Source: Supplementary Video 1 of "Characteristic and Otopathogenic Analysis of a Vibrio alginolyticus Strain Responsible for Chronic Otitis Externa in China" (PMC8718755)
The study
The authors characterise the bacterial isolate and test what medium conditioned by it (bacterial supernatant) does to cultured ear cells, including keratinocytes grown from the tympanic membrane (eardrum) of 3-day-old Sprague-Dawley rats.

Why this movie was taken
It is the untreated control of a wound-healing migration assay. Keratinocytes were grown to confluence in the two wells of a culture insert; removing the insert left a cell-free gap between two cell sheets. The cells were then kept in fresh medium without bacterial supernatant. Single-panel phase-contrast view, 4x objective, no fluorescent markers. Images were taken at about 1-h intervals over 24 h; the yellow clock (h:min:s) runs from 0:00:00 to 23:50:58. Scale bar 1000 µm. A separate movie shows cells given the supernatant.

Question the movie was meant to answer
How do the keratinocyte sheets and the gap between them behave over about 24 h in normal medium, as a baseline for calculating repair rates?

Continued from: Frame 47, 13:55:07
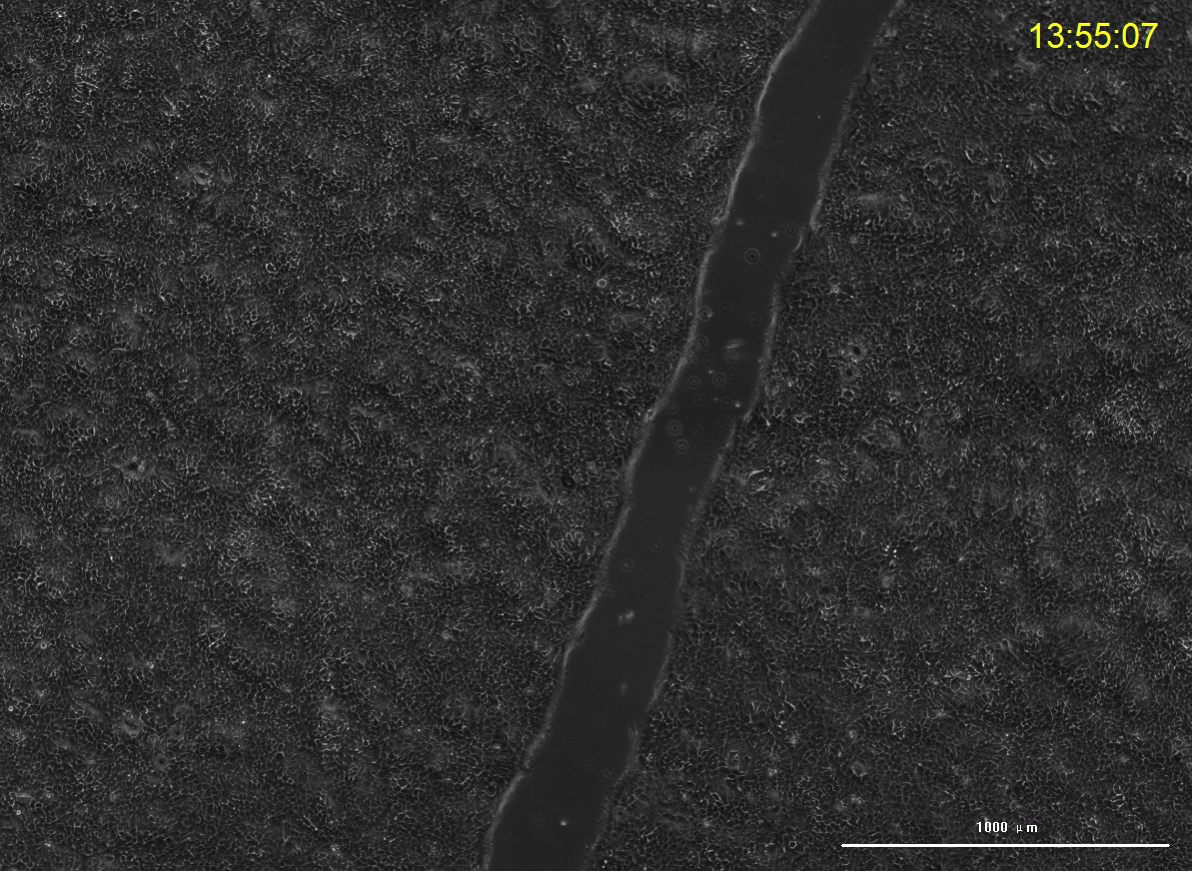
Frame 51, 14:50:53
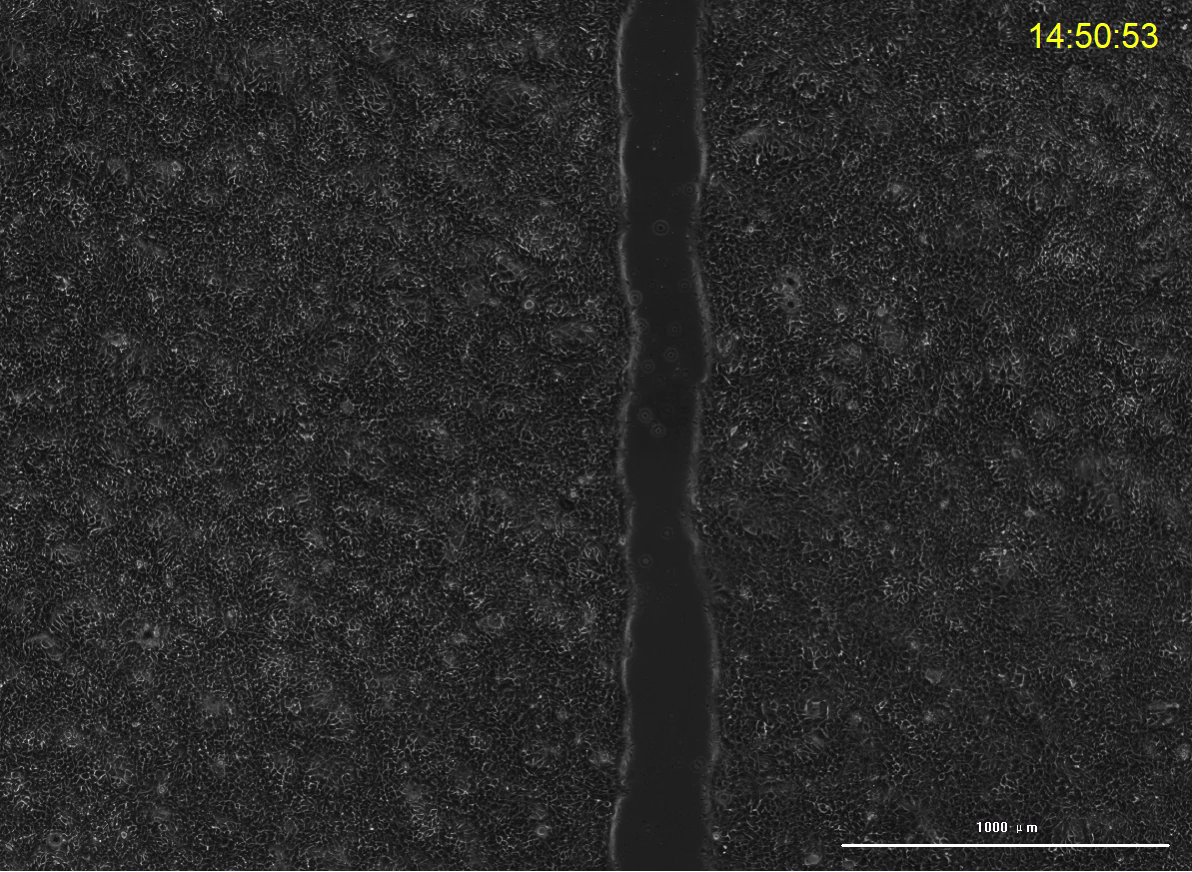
The keratinocyte fronts gain a little more in these 56 minutes. Next to settled bodies that can be matched between frames, the gap goes from about 0.22-0.24 to 0.22 mm, a loss of at most 15 µm and close to measurement error. This neither confirms nor excludes the modest acceleration I suggested. The dish was moved and turned by almost 20°, so the gap's new orientation is not migration.

Rows behind both fronts are still drifting inward, by roughly 4-8 µm within 0.2 mm of the edge and 2-4 µm at 0.2-0.35 mm. A pair of dark spots about 0.27 mm behind one front keeps its distance from a settled body, so these spots probably lie on the sheet or out of its plane and are a poor guide to its flow. The lobes and a notch in that front persist, as expected if junctions hold edge cells to slower neighbours. Closure is uneven, with the gap about 0.20 mm at its narrowest and nearly 0.29 mm elsewhere, so my 0.05 mm projection for 24 h was probably too optimistic for wide stretches.

The bright bodies that recently appeared in the gap have mostly gone, so they were probably loose debris or shed cells rather than migrants.

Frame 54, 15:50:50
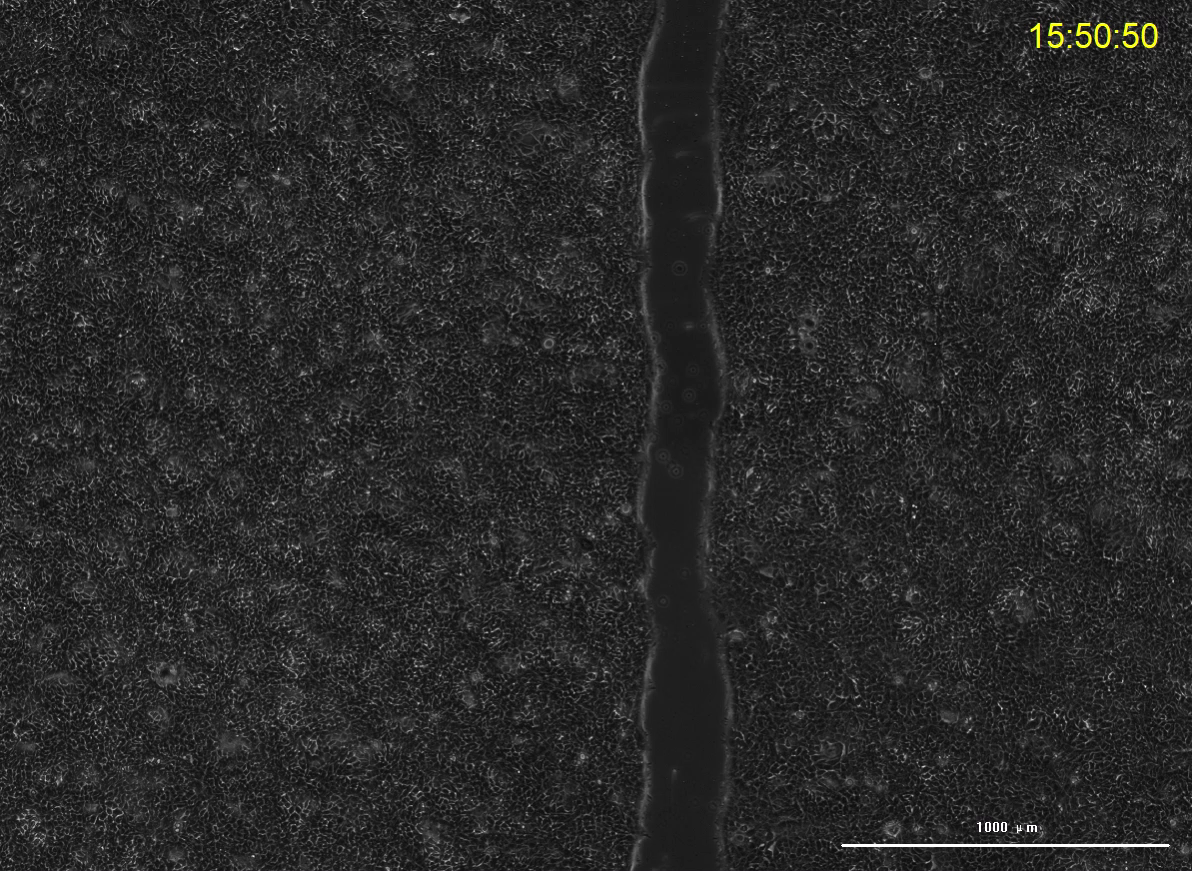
The keratinocyte fronts advance steadily, narrowing the gap by roughly 15 µm in an hour, from about 0.22 to 0.20 mm at matched stretches. Measured against settled bodies in the gap, each front gains about 5-10 µm. Closure has averaged about 17 µm/h since 12 h, against 12-14 before, which supports the modest acceleration I had left open. The sideways and lengthwise jump is another dish movement.

Both sheets now follow their edges in much the same graded way. Cells within 0.1 mm of either edge move inward about 7 µm in the hour, nearly all of the front's own gain, those 0.1-0.2 mm back about 6 µm, those 0.2-0.35 mm back 3-4 µm and those 0.35-0.6 mm back about 2 µm. Each sheet is therefore being drawn out gently over hundreds of micrometres, as expected if traction at or near the edge passes backward through junctions. The paired dark spots about 0.3 mm behind one front still do not move with the cells around them.

The lobes and notch persist, and the gap still varies from about 0.18 to 0.26 mm. At this pace, narrow stretches could meet by about 24 h, while wide ones probably would not.

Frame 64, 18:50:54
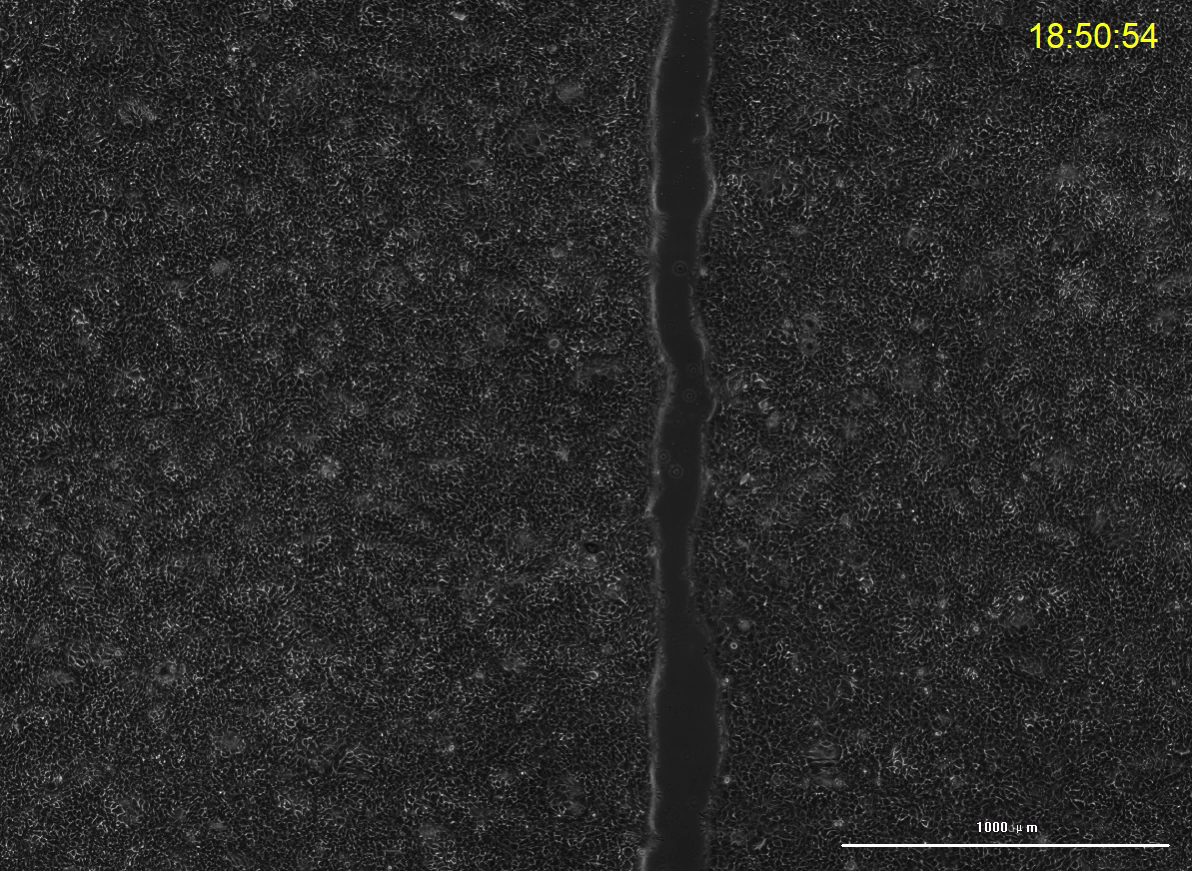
The keratinocyte fronts keep closing at the faster pace reached after 12 h. The gap narrows from about 0.20 to 0.14-0.15 mm at matched stretches, roughly 17 µm/h combined, with settled bodies fixed for reference. Both fronts gain about 20-30 µm on average, and more along some stretches than others, probably reflecting local differences in traction or cohesion. The sheets have not touched.

The graded following of deeper rows continues in both sheets. Over these three hours, cells within 0.1 mm of either edge move inward about 17-18 µm, those 0.2-0.35 mm back about 8-10 µm and those 0.35-0.6 mm back about 5 µm. A round body about 0.3 mm behind one front drifts some 15-18 µm toward the gap, carrying on the drift it has shown for hours, so this is sustained movement of the sheet and not a new recruitment of deep rows. A bright cluster just over 0.1 mm behind the other front shifts similarly. No tear opens between the moving and the still tissue, so cohesion holds while the sheet stretches or gains cells; which of these dominates is not resolved.

Closure stays uneven, from about 0.11 to 0.21 mm. Narrow stretches could meet near 24 h, but wide ones would probably remain open.

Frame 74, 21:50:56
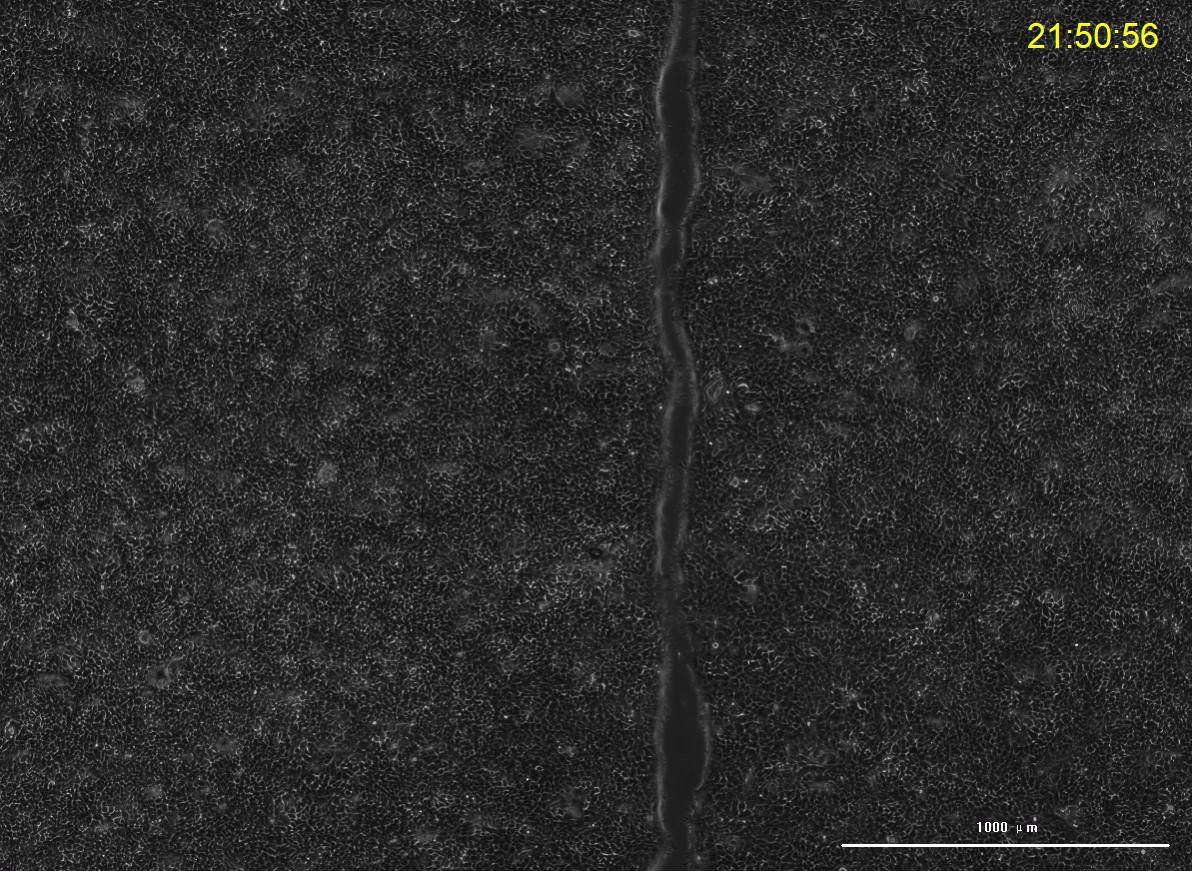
The two keratinocyte sheets are close to meeting, still as cohesive fronts and now at about 20-25 µm/h combined. At matched stretches the gap narrows from about 0.14-0.15 to 0.08 mm, fairly steadily over the three hours. Measured from settled bodies still in the gap, both fronts gain roughly 20-40 µm.

Cells just behind both edges speed up with the fronts: within 0.1 mm they move inward at about 8-9 µm/h in the last two hours, against 4-6 before, and those 0.1-0.2 mm back reach 6-7 µm/h. Rows 0.2-0.35 mm back keep their earlier 2-4 µm/h. The gain in speed is thus confined to the nearest 0.2 mm, so it is probably a response of the front rows to the narrowing gap, perhaps as facing margins thin and reach forward, rather than a push from deeper in the sheet. A bright cluster about 0.15 mm behind one front moves about 25 µm, and the round body 0.3 mm behind the other drifts another 15 µm or so.

At the narrowest stretches only a hazy strip separates the cobblestones. Thin leading margins may be touching there, but neither contact nor new junctions can be resolved. The widest pocket is still nearly 0.15 mm across, so closure by 24 h should be partial.

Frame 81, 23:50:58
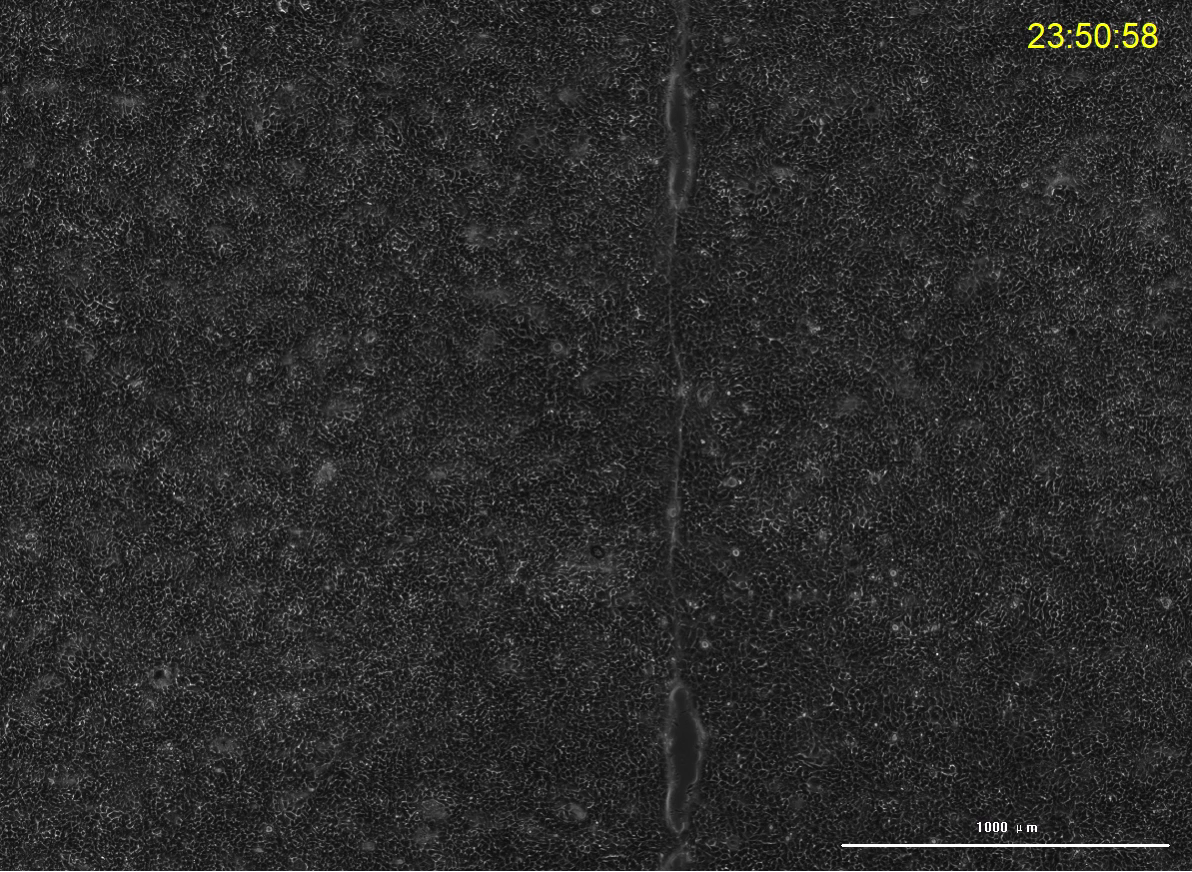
The two keratinocyte sheets have met along most of their length, turning one continuous gap into a thin seam with separate open pockets. Between two pockets the seam runs about 1.4 mm, where roughly 0.08 mm had remained. Narrow stretches close first and the joined length then extends from them, much like zippering. In the matched middle stretch, most of the closing comes in the last hour, faster than the earlier 20 µm/h. Thin leading margins meeting, and perhaps merging, could explain this.

The pockets still narrow at about 15-20 µm/h, to roughly 0.07 and 0.12 mm, so closure is partial as expected. A body 0.1 mm behind one front moves about 30 µm toward the seam, suggesting nearby rows follow.

In other epithelia, contact restores cadherin junctions and inhibits protrusion; the persistent seam suggests fusion is recent, but junctions are not resolved. In normal medium, over nine-tenths of the visible cell-free area has closed by 24 h.

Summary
Eardrum keratinocytes form a cohesive sheet. In other epithelia, a free edge releases contact inhibition, edge cells pull forward by actin protrusion and integrin adhesion, and junctions transmit that pull backward. Here two sheets faced a gap of about 0.40 mm. They started slowly, losing only about 20-25 µm in the first 3 h, then moved as broad lobes without long leader-cell fingers or detached migrants. The gap was about 0.35 mm at 6 h and 0.27-0.28 mm at 12 h, closing at roughly 12-14 µm/h combined. It closed at about 17 µm/h from 12 to 19 h and 20-25 µm/h from 19 to 22 h, reaching 0.20 mm near 16 h and 0.08 mm near 22 h. Rows behind the edges followed from the first hours, fading with distance: over 24 h the tissue just behind the edge moved about 150 µm in one sheet and 110 µm in the other, tissue 0.2-0.35 mm back about 90 and 50 µm, and tissue beyond 0.6 mm little. By 23:50:58 the sheets had met along most of their length, leaving a thin seam and separate pockets. Lamellipodia, junctions and divisions were not resolved, so the mechanism is inferred.

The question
The movie answers this clearly for this one field: in normal medium both sheets stay continuous and close over nine-tenths of the visible gap within 24 h, incompletely and at a changing rate. The frames at 0:00:00, 9:02:20, 11:55:06, 15:50:50 and 23:50:58 show the progression. As a quantitative baseline it is only partial. A single average would hide the slow start, the modest later acceleration and the rapid final meeting. Dish movements changed the visible stretch, small shifts between joined image tiles (about 10 µm at 3 h) are as large as an hour's closure, and one field gives no estimate of variation. It cannot separate migration, spreading and division. In the companion movie with supernatant the gap starts wider, near 0.48 mm, and still measures about 0.32 mm at the end, so absolute front advance is a fairer comparison than percentage closed.

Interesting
The fronts sped up gradually, modestly after about 12 h and more after 19 h. In the last hours the gain in speed was confined to the nearest 0.2 mm, so it probably arose in the front rows, perhaps as facing margins thinned. I am fairly sure of the change, not the cause. Traction force microscopy over 24 h, with and without partial Rac inhibition, would test it.

The sheets followed their edges as deep cohorts, with the stretch spread over hundreds of micrometres. A dark body lodged 0.2 mm behind one front travelled nearly 0.2 mm. I am fairly sure of this, since cell texture throughout both sheets shows it. It contrasts with damage-free clearing of another epithelium, where free space alone moved mainly the leading edge [PMC3167843], and it fits work in which followers pull on cells at the margin before leaders appear [PMC6110746]. Whether followers here are dragged, crawl actively or are pushed by division is open. Labelled nuclei, EdU with a division blocker, and cutting the sheet a few rows behind the edge would separate these.

The last pockets lie near stretches that were already wide at 15:50:50, and the joined sheets still show a seam. Early unevenness may therefore set where closure finishes, and fusion may lag behind contact. I am fairly sure of the first for the lower pocket, unsure of the second. Longer imaging with labelled E-cadherin and actin would show whether the seam matures and whether pockets close by crawling or by an actin purse-string.

